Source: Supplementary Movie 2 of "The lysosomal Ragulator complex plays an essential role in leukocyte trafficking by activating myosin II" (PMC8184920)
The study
The authors compare bone marrow-derived dendritic cells (BMDCs) from wild-type mice and from mice lacking Lamtor1, a lysosomal membrane protein of the Ragulator complex, in dendritic cells. They film the cells in 2D devices and in 3D collagen gels to test what Lamtor1 does in cell movement.

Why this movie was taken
It is the wild-type half of a 2D directional migration test; the Lamtor1-deficient half is a separate movie. Wild-type mouse BMDCs are in an EZ-TAXIScan chamber (slit size 5 µm). Two compartments, one loaded with the cells and the other with the chemokine CCL19 (5 µg/ml), are joined by a microchannel, presumably the pale band between the two horizontal lines. The sides are not labelled; cells are probably loaded below and CCL19 above. Transmitted light (phase contrast per the methods), single panel, no fluorescent marker. Frame interval: 1 min per the movie description, but 30 s per the methods. No clock or scale bar is printed; some file frames are duplicates.

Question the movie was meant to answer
How do wild-type dendritic cells behave in a 2D channel with CCL19 on one side, in direction, speed and shape?

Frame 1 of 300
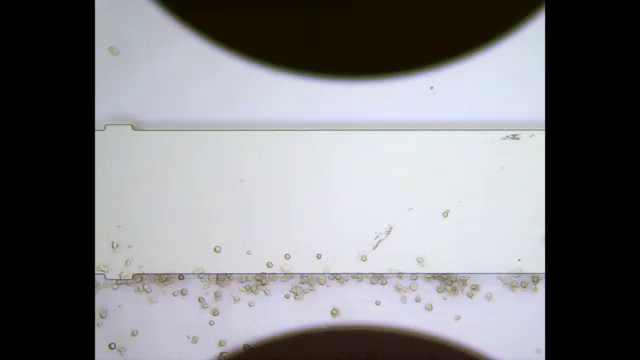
Dendritic cells carry captured antigen from tissues to lymph nodes, and mature ones find the way by sensing CCL19 with the receptor CCR7. In other work, CCR7 signals through Gi to polarise the cell: actin polymerises at the front, while myosin II contracts the rear and pulls the cell body along. Here wild-type BMDCs face that cue in a slit 5 µm high, shallow enough to press on them from above and below, so they can crawl between two surfaces. CCL19 diffusing through the slit should form a gradient, and the test is whether the cells read it, how fast they travel and what shape they take. These cells set the baseline for those lacking Lamtor1, a lysosomal Ragulator component.

The population is still at the start. Most cells crowd along the lower entrance, which fits loading on that side, and the slit beyond is almost empty. Most are rounded, though several at the entrance bear thin, ragged veils, typical of dendritic cells and a sign that their actin is already active. A few cells sit just inside, and one farther in bears a short knob on the side facing the presumed CCL19 source; it could be a new front or a trailing rear. One frame cannot show whether they crawled there or were carried in during loading, so directed migration is not yet shown.

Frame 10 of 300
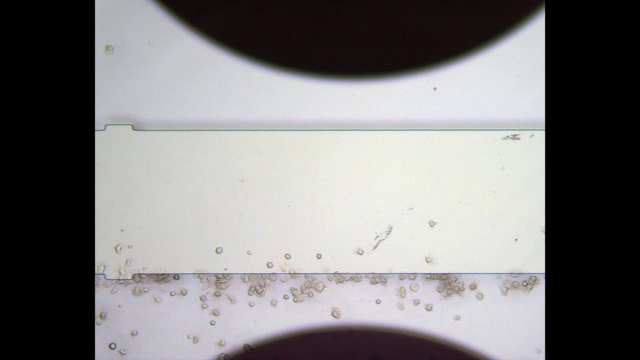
The dendritic cells are already motile but do not yet move as a directed population, perhaps because the CCL19 gradient is still forming or CCR7 signalling has not yet polarised most of them. The cell farthest in crawls obliquely back toward the loading side, and its short process follows behind the body, then swings sideways before the outline becomes irregular. The process was therefore probably a uropod, the myosin-rich rear. A small particle drifts the opposite way, so flow is unlikely to be carrying this cell.

Near the entrance, one cell shifts slightly inward while another moves sideways, as expected if each cell's actin is picking its own front. Several round neighbours stay put, so confinement alone is not enough to start them crawling. Most cells remain crowded outside, with only small rearrangements in their clusters. Chemotaxis is therefore still not shown.

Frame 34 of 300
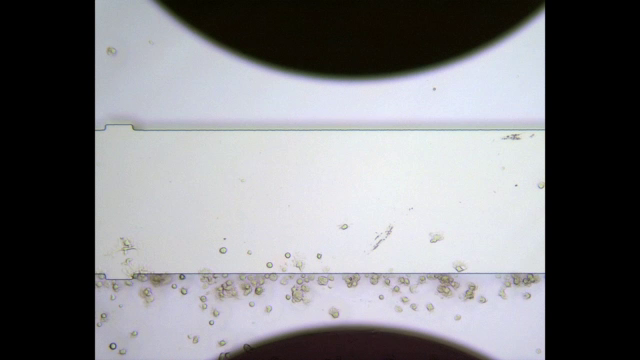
Several dendritic cells now advance toward the presumed CCL19 side, but the response is still patchy. One cell that sat just inside the slit climbs steadily and obliquely, covering roughly a sixth of its length with thin veils changing around a compact body, as expected if actin keeps rebuilding one front. At the field margin another cell apparently gets farther, about a third of the slit. A free particle drifts the same way at a similar pace, however, so flow could be helping these cells and the direction alone does not prove chemotaxis.

The cell that was heading back elongates, then meets one coming up from the entrance; they end pressed together with veils spread, probably a transient contact rather than fusion. This backward path, against the particle's drift, shows autonomous crawling. Newly visible veiled cells sit just inside the entrance, so recruitment may be starting, while round neighbours hardly move, perhaps unpolarised, non-viable or less mature.

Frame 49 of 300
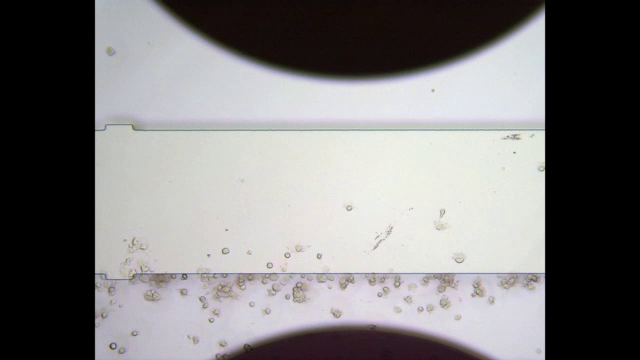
The dendritic cells inside the slit are now more consistently polarised toward the presumed CCL19 side, as expected if CCR7 signalling is biasing where actin polymerises. The pair pressed together comes apart: a compact cell slips ahead and draws out a narrow rear toward its broad, veiled partner, probably a uropod being pulled in by myosin II. Two bodies separating supports transient contact over fusion.

Just inside the entrance, another cell keeps a fan-like veil on its CCL19-facing side with the body behind, and advances only slightly. The compact climber covers about an eighth of the slit, and the cell at the field margin a similar distance, so pace varies between cells.

Free particles still drift the same way, one of them faster than the cells, so flow could still contribute. The stable leading veil and changing rear favour active crawling, whereas several round cells stay put. More veiled cells gather inside the entrance notch, so recruitment continues but remains sparse.

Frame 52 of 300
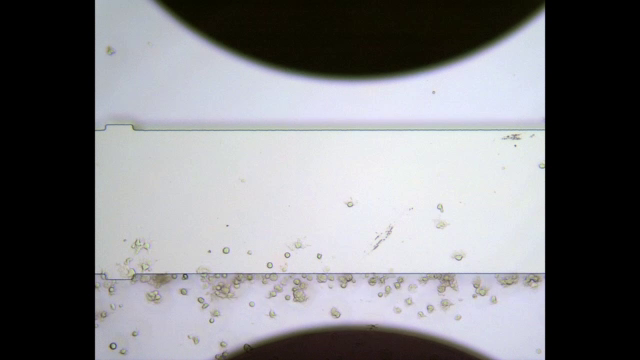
The dendritic cells continue their slow advance toward the presumed CCL19 side, in what is effectively one step because the intervening file frames are repeats. The leading cell of the former pair moves farther from its partner, and its long rear shortens into a small tail behind a rounder body. That fits myosin II retracting the uropod while the front holds its course. The partner barely moves, its veils spread sideways.

The compact climber gains only about 2-3% of the slit and puts out thin veils around its front and flanks. A ragged veiled cell nearer the entrance gains about as much, while the fan-veiled cell hardly moves and its veil narrows, so protrusion and net travel are not tightly linked.

Two free particles in the slit move the same way, one faster than the cells, so flow remains a possible helper. Round neighbours again stay put, and veiled cells by the entrance notch rearrange without clearly advancing as a group.

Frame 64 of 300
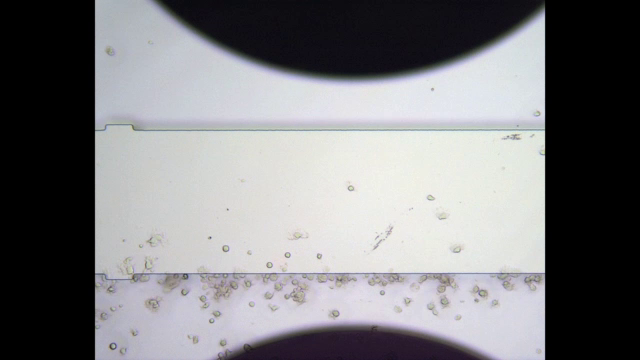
Dendritic cells inside the slit keep advancing toward the presumed CCL19 side, each reshaping its actin front on its own schedule. The leader of the former pair draws in its tail, flattens crosswise and turns obliquely sideways. Free particles run almost straight toward the CCL19 side, so this turn is best explained by crawling, probably with actin building a new front on its flank. A veiled cell near the entrance notch also travels mostly sideways.

The compact climber covers about 11% of the slit. That matches the particles' 10-14%, so its speed could still include drift. The former partner, fan-veiled cell and ragged cell gain only 5-7% with broad veils, perhaps because spreading increases surface contact and drag.

A cell now lies beyond the CCL19-side exit, but it entered view from the field margin, so its crossing was not seen. Most round cells stay put, probably stuck or unpolarised.

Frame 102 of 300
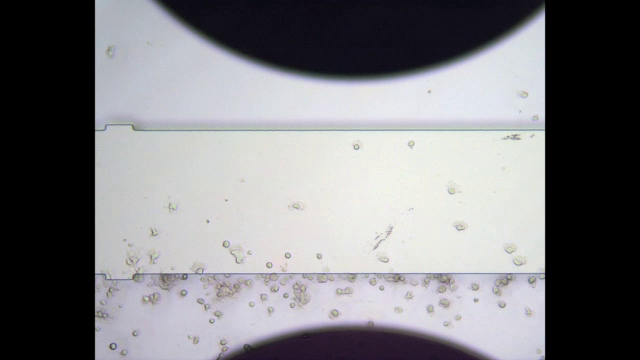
The dendritic cells keep climbing toward the presumed CCL19 side with their veils leading, which favours active crawling, but flow is still not excluded. Two free particles in the slit stop by about a third of the way through the interval, probably because they stick: another near the notch goes on drifting almost straight to the same side, at about 3% of the slit per real step. That is at least as fast as the quickest cells. Round neighbours barely move, so this drift does not carry every body in the slit.

Pace tracks shape: the compact climber covers about 30% of the slit and the former pair's leader almost 40%, its sideways turn straightening out and a short tail trailing. Broadly veiled cells gain about 16-22%, perhaps because spreading raises adhesion. Near the notch, what looked like one veiled cell separates into two; one elongates and climbs ahead.

At the field margin, a cell crosses the CCL19-side exit in view, then slows. New veiled cells enter from the loading side, so recruitment is rising, while most round cells inside remain probably unpolarised or non-viable.

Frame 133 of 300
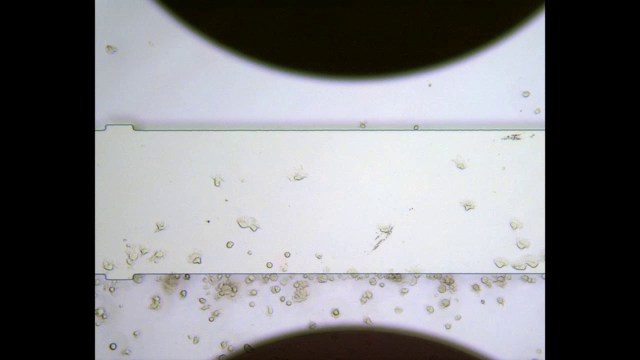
The dendritic cells now show a coherent bias toward the presumed CCL19 side. Most veiled cells gain about 12-21% of the slit, many holding a fan-shaped veil ahead of the body, as expected if CCR7 keeps actin assembly on the chemokine-facing side. A free particle near the notch still drifts almost straight the same way, at about 3% of the slit per real step against 1-2% for these cells, although two others remain stuck. Shared direction alone therefore cannot separate guidance from flow; the leading fans and the still, round neighbours favour crawling.

The two compact front-runners move fastest, then cross the CCL19-side exit one after the other and stall just beyond it. They may lose the tight confinement there, meet a flatter gradient, or desensitise CCR7; the movie cannot separate these.

Speed and direction are partly separate. One veiled cell on the notch side thins, refans and travels over a third of the slit's length, but more sideways than forward. A large veiled cell advances by about a fifth and ends two-lobed, either stretching or two cells in contact.

At least three more veiled cells enter from the loading side, so recruitment continues, while round cells inside remain nearly still.

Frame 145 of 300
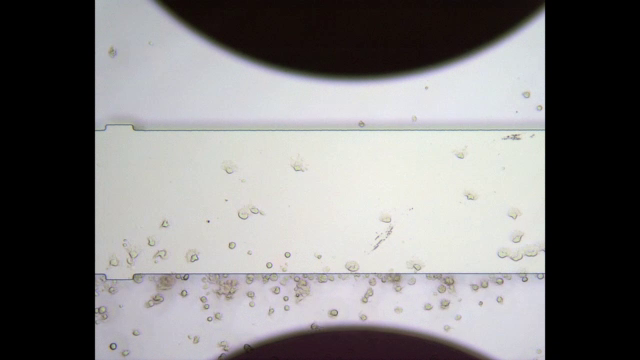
The dendritic cells hold a steady, shared course toward the presumed CCL19 side, as expected if CCR7 keeps actin assembly biased to one edge. Most veiled cells well inside the slit gain about 6-9% of its length with fans ahead of their bodies, while stuck particles and round neighbours hardly move. One front-runner also drifts sideways by nearly as much as it climbs, so the bias steers cells without fixing a straight path.

Two more cells enter from the loading side. In one, a broad veil spreads into the slit first and the body follows, suggesting that actin-driven protrusion leads entry and contraction or traction then brings in the bulky nucleus.

The two-lobed cell now resolves into two bodies, one trailing a thin tail, so it was probably two touching cells. A row of touching cells near the field margin advances together, so contact does not stop migration.

Of the two cells past the exit, one moves a little farther out, so its stall was only temporary.

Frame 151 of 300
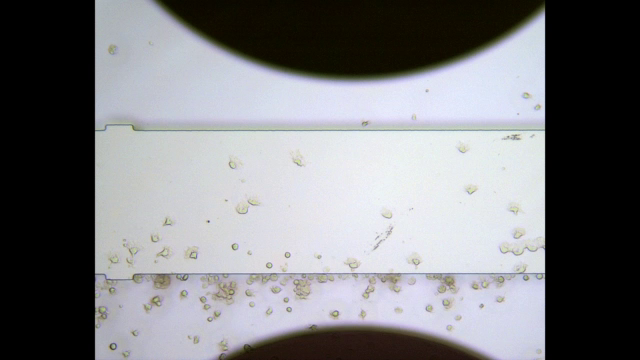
The dendritic cells keep their shared course toward the presumed CCL19 side: most veiled cells well inside the slit gain about 3-5% of its length, while stuck particles and most round neighbours stay in place. The row of touching cells near the field margin also advances a little without breaking up.

The cell that trailed a thin tail beside its neighbour makes the largest gain among them, about 6%, as the tail disappears and its body broadens. Myosin II is probably retracting the rear, releasing the cell for a forward step while actin respreads the front.

At the CCL19-side exit, a rounded cell becomes ragged, then elongates and shifts slightly sideways along the edge. It can therefore still rebuild protrusions, so its stall there is not a general shutdown of motility; a flatter gradient or lost confinement remains possible.

Another veiled cell appears just inside the loading-side entrance near the row, so recruitment continues one cell at a time.

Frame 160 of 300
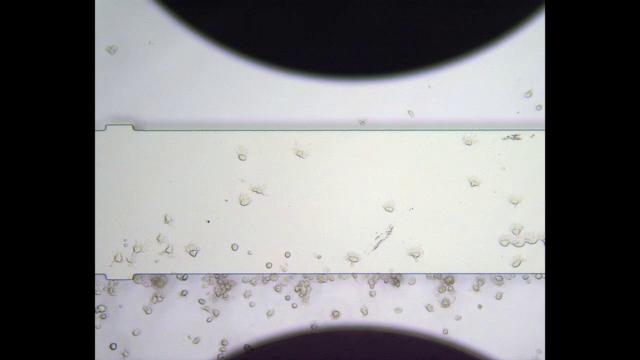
The dendritic cells away from the notch keep reading the same direction. Veiled cells in mid-slit and near the exit each gain about 4-6% of its length, while stuck particles and round neighbours stay put. The foremost one comes close to the CCL19-side exit with its veil still spread ahead, so actin assembly probably remains biased forward almost to the end of the slit.

Near the notch the bias looks weaker: several veiled cells slide sideways, away from the field margin, as much as or more than they climb. The notch may distort the local gradient, or neighbours may deflect one another. The touching row advances about 5%, closing on a slower cell ahead, and the newest entrant moves fully inside. In the former touching pair, one cell stretches crosswise and gains about 8%, widening the gap.

Past the exit, one cell elongates and creeps outward, while the cell at the edge rounds up and then turns ragged again, suggesting it cycles through protrusion and retraction with little net travel.

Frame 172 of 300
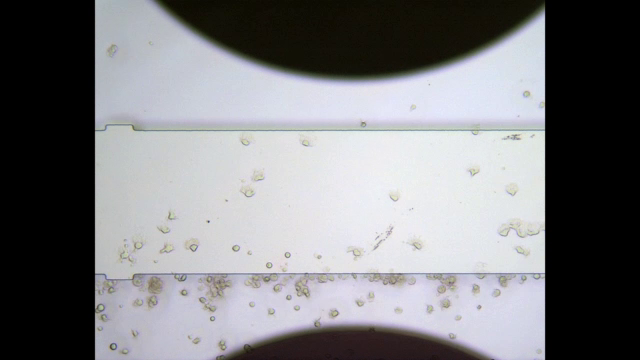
The dendritic cells keep their bias toward the presumed CCL19 side right up to the exit. Most veiled cells in mid-slit or near the exit gain about 5-10% of its length, while stuck particles and round neighbours stay put. The foremost one reaches the exit edge, its outline now straddling it.

The cell that was stretched crosswise gains about 10%. It climbs steadily while still elongated, then draws in its thin end and becomes a compact, veiled body. Its advance therefore does not wait for rear release, though myosin II probably drives the shortening. A fan-veiled cell nearer the entrance gains only about 4%, so a broad front again does not ensure speed.

The touching row gains about 8%, catches the slower cell ahead and joins it, yet keeps its course. Notch-side cells still drift sideways, some barely climbing. A faint veil at the loading-side entrance may mark another entrant.

Past the exit, several cells round up with little travel, consistent with weaker guidance or lost confinement there.

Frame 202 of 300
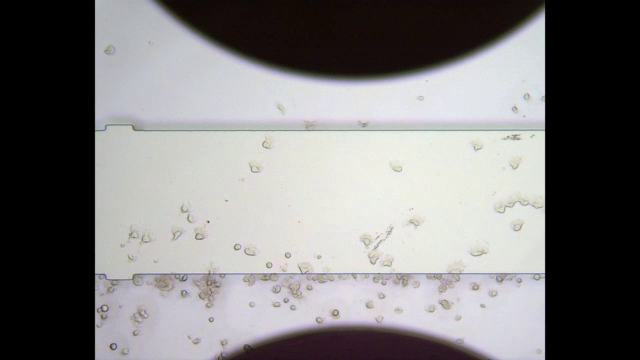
The dendritic cells now form a steady stream toward the presumed CCL19 side, and recruitment picks up. Most veiled cells beyond the entrance zone gain about 15-23% of the slit, roughly their earlier pace, while most round neighbours barely move. The touching row keeps up at about 16%, so contact costs it little speed. A free particle near the field margin drifts the same way at about 3% of the slit per real step, faster than the cells, so flow is still present.

The faint veil at the entrance did become a whole cell, and three more cells enter fully. Others still have fans projecting inside, supporting entry led by actin protrusion. One entrant spreads flat along the edge before climbing with its veil ahead. Another spreads its veil over a small round body that had lain still inside the slit, and the body disappears beneath it and leaves its place; the veil probably sticks to it.

Three cells cross the exit. One elongates and moves well clear, another moves outward and sideways, and the third lingers ragged at the edge, so leaving confinement does not impose a uniform arrest.

Near the notch, two cells touch, then slide past each other, gaining little forward distance; neighbour contact or a distorted gradient could explain their sideways paths.

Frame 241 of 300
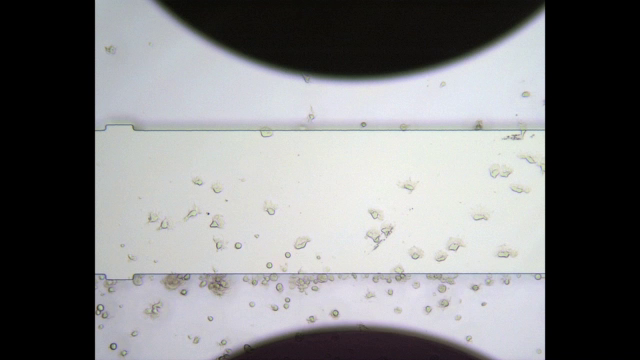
The dendritic cells keep a steady pace toward the presumed CCL19 side, most veiled cells away from the notch gaining about 21-30% of the slit while most round neighbours stay put. That holds whether the veil is broad or the body compact, so the earlier tie between shape and speed weakens. A free particle in mid-slit drifts almost straight that way by about 47%, so flow persists, and is faster than the cells.

The touching row splits into two groups that keep climbing, so the cells were probably steering individually in loose contact. Cells crawling across debris near mid-slit gain only about 15-22%, perhaps slowed by the obstacle.

Several more cells enter from the loading side, fans first. One pulls free of a cluster as a stretched body with a thin tail, then becomes compact, as expected if myosin II retracts a rear still held by its neighbours. The entrant that swept up a small round body carries it about a tenth of the slit, then leaves it behind at its rear, so a crawling cell can drag and release its surroundings.

Notch-side cells still slide sideways, and most gain only 8-14%, consistent with local distortion of the gradient.

At the exit, more cells cross. One slips along the edge, another stays in a dark, ragged clump with a neighbour, and others move outward, so fates there still differ.

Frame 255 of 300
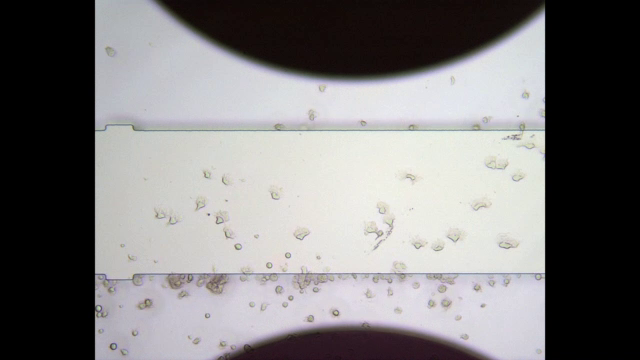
The dendritic cells keep chemotaxing at a near-steady pace: most veiled cells away from the notch gain about 5-9% of the slit, while round neighbours stay put. One cell near the CCL19 side first extends sideways with a small knob behind, then draws it in and climbs as a compact body, probably through myosin II contraction. Cells at the debris gain about 4-6%, close to several free neighbours, so the obstacle now explains little slowing.

At the exit, a flat, pale cell crosses and becomes smaller and darker while sliding along the edge, suggesting that confinement helps keep it flattened. Another pulls a stretched body through, and the ragged clump separates into two cells. Farther out, one cell turns partly back toward the slit, fitting weaker guidance there.

Notch-side cells still slide away from the field margin, but a few climb 7-8%, so their forward bias is not lost. At the loading entrance, fans spread inward before most of the bodies follow.

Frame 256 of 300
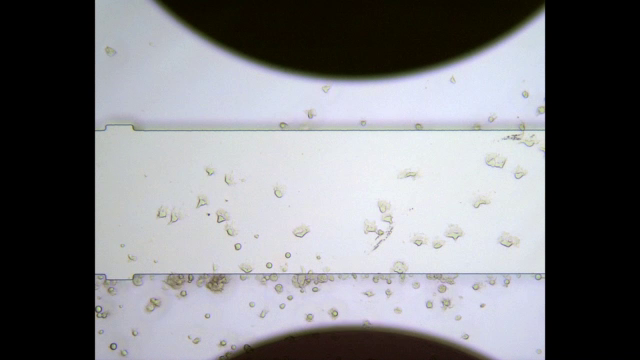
The dendritic cells take one more real step toward the presumed CCL19 side, and the pace holds: most veiled cells away from the notch gain about 1-3% of the slit while round neighbours stay put. Single steps this even suggest continuous crawling, with actin rebuilding the front while the body follows, rather than long pauses and lunges.

Shape changes faster than course. A crescent-shaped cell shifts its veil mainly to one flank and tilts its body, yet still climbs about 2%. Two touching cells near the exit press closer until their boundary blurs, probably through overlapping veils, and advance together.

At the exit, two cells slide along the edge and a third just outside moves sideways the same way, while another rounded cell stays still. Crawling along the edge is likely, though local flow is possible.

At the loading entrance, two fan-bearing cells show more defined bodies at or just inside the edge, so entry continues.

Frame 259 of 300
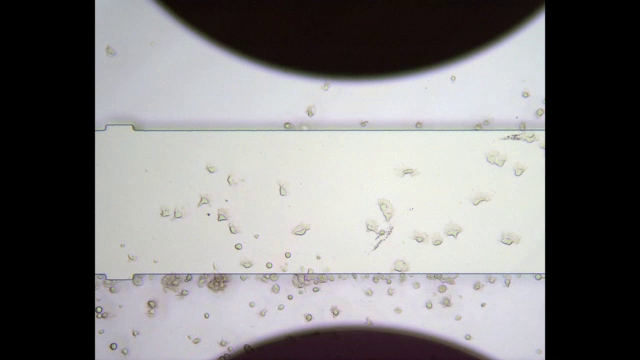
The dendritic cells take another single real step toward the presumed CCL19 side. Most veiled cells away from the notch gain about 1-2% of the slit, while round neighbours stay put, so the pace seems continuous at this sampling.

Contacts change faster than course. The touching pair near the exit regains a clear boundary as it climbs, which supports overlapping veils over fusion. Just above the mid-slit debris, two other cells press into what looks like one elongated body, probably the same kind of transient contact. The crescent-shaped cell now spreads veil on both flanks and levels its body, as if actin assembly has rebalanced along a wide front.

Near the notch, most gains are sideways. One cell farther along the slit also slips sideways while stretching, its veil still ahead.

Past the exit, a ragged cell moves back toward the edge, a pointed cell rounds up and a round one turns ragged, fitting weaker guidance there. At the loading entrance, one fan-bearing cell advances about 2-3%, its body now clearly inside.

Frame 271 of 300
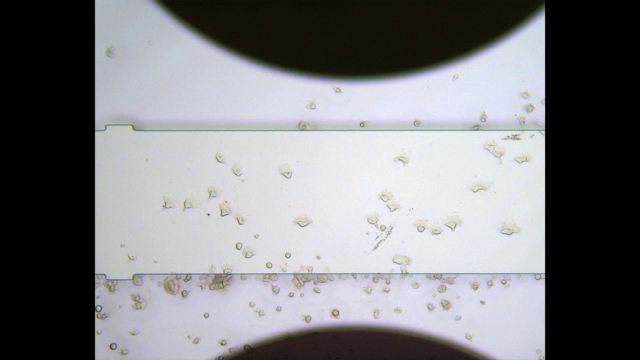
The dendritic cells keep chemotaxing at a near-steady pace, most gaining about 5-9% of the slit while most round neighbours stay put. Notch-side cells now gain 3-8%, overlapping the rest, although several still move as far sideways; local distortion deflects them more than it abolishes their bias.

The fastest, a stretched cell between the notch and mid-slit, gains about 12% as it becomes compact behind a broad veil, probably as myosin II draws in its rear while actin respreads the front. Above the debris, the elongated body resolves into two climbing cells, confirming transient contact. Beside the debris, a small rounded body without a visible veil trails a veiled cell by a thin link and climbs about 3%, probably pulled along by it.

At the exit, a flat cell by the field margin crosses as a thin, stretched body, showing how readily it deforms. Nearby, two cells press together, then one moves outward with a point ahead while the other flattens along the edge, so fates there remain mixed.

At the loading side, a broad body moves inward with a narrow extension reaching back to the edge, either its uropod or a follower in contact.

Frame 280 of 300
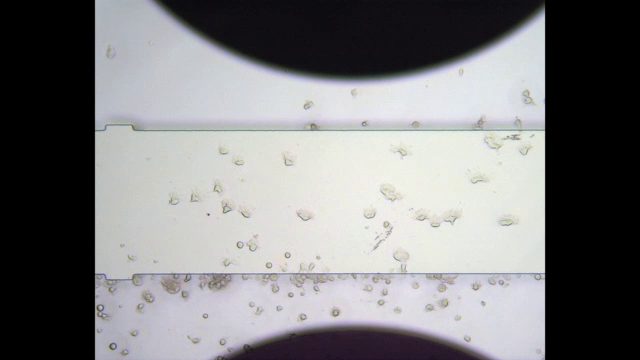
The dendritic cells keep chemotaxing at the same pace, most of those away from the notch gaining about 4-7% of the slit while most round neighbours stay put. Notch-side cells gain only 2-5%, and several slide as far sideways, so the deflection there persists.

The pair above the debris presses together again, and the pair near the exit also closes up. Both keep climbing, so these contacts seem brief and reversible and do not override guidance.

At the loading side, a veiled cell emerges beside a large cluster that becomes rounder and smoother behind it, as expected if its fan led the way in. The broad entrant moves inward about 3%, and the extension behind it now looks more like a separate body at the edge, favouring a follower over a uropod.

Past the exit, one cell moves outward, then apparently turns back to a neighbour at the edge; another slides along it. Both fit weaker guidance there.

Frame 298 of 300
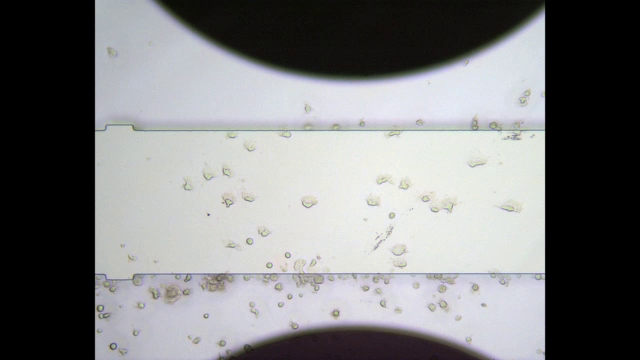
The dendritic cells advance as steadily at the end as before, most gaining about 8-13% of the slit. Notch-side cells still drift sideways but most now climb 9-16%, so whatever deflects them need not slow them forward. Two rounded cells without visible veils also move. The one near the debris, lately linked to a veiled cell, climbs about 7% on its own. The other slides about 7% sideways and climbs slightly, beginning close beside a veiled cell that may push or drag it. Other round cells stay put. That veiled cell also spreads over a small loose body and carries it off, so cells here can displace what they touch. A free particle still drifts straight toward the CCL19 side, so displacement without a veil could also be passive.

The pair above the debris separates again and both cells climb. At the loading side, a distinct body now sits inside behind the broad entrant, confirming a follower.

At the exit, the broad, flat mass formed by the touching pair squeezes across near the field margin and comes apart: one cell ends compact outside, the other is still straddling the edge. The leading cell probably folds back its actin-rich veils once confinement eases. Elsewhere past the exit, one cell travels outward to the pillar while another slides along the edge, so guidance there stays mixed. Overall, these wild-type cells show persistent, individually steered movement toward the presumed CCL19 source.

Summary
Dendritic cells crawl by building actin at a front and contracting myosin II at the rear; CCR7 sensing of CCL19 probably chooses which side becomes the front. Each image fills three file frames, giving 100 real images, and the stated intervals conflict, so I give times as frame numbers.

At frame 1, most cells crowd the loading entrance. By frame 10, a few crawl without a shared direction, one of them backward against a drifting particle. By frames 34-64, several climb toward the presumed CCL19 side, and the shared bias is clear by frame 133, when two front-runners have crossed the exit. Free particles drift the same way at about 3% of the slit per image from early frames to at least frame 286; two that stop near frame 76 probably stuck. A slow flow therefore persists, though most round cells hold still in it.

From about frame 202, cells enter steadily, often with the veil first and the body following. Advance stays near-steady to frame 298, mostly about 0.4-0.7% of the slit per file frame. Cells beyond the exit stall, slide along the edge, turn back or move outward.

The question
The movie answers partly. Direction is clear: veiled cells move persistently toward the presumed CCL19 side (frames 102-298), with sideways detours near the notch. Leading veils, still round neighbours and the early backward crawler favour active crawling. With background flow the same way, unlabelled sides and no no-CCL19 control, it cannot prove that CCL19 guides them or that flow adds nothing.

Speed is fairly uniform: cells away from the notch gained about 21-30% of the slit between frames 202 and 241. Early compact cells were faster (frames 64-102). If the slit is the 260 µm given for this device type (PMC5374612), most cells advance about 3-5.5 µm per image, or that many µm/min at 1 min per image and double at 30 s.

Shape is also clear: most movers carry a broad, changing veil ahead of a compact body (frames 160, 255, 298), sometimes with a brief tail. In the companion Lamtor1-deficient movie, displaced cells advance about 1.2% of the slit per image against 1.6% here, with less straight paths (forward gain over path 0.75 against 0.86). This is a rough comparison of one field each.

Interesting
1. Notch-side cells slide away from the near side margin while climbing. A round cell slides the same way by over a fifth of the slit's length from frame 1 to 298, while other round cells hold still. Particles near the notch drift almost straight, so flow alone is a poor explanation; a distorted gradient or pushing by neighbours remains possible. The slide is certain, its cause is not. Test with a fluorescent dextran gradient and inert beads.

2. Touching cells climb together, then separate (row, frames 145-241; debris pair, 259-298). Cells also sweep up, carry and drop a small loose body (frames 193-232). Contact transmits force but probably does not override individual steering; I am fairly confident. Track membrane-labelled cells, comparing paired and single cells for speed and turning.

3. Past the exit, cells often lose their common course, and a flat cell becomes compact (frames 241-255). Confinement may sustain both flattening and guidance, or the gradient may flatten there; confidence is low to moderate. Vary slit height and gradient separately while imaging F-actin and CCR7 internalisation.

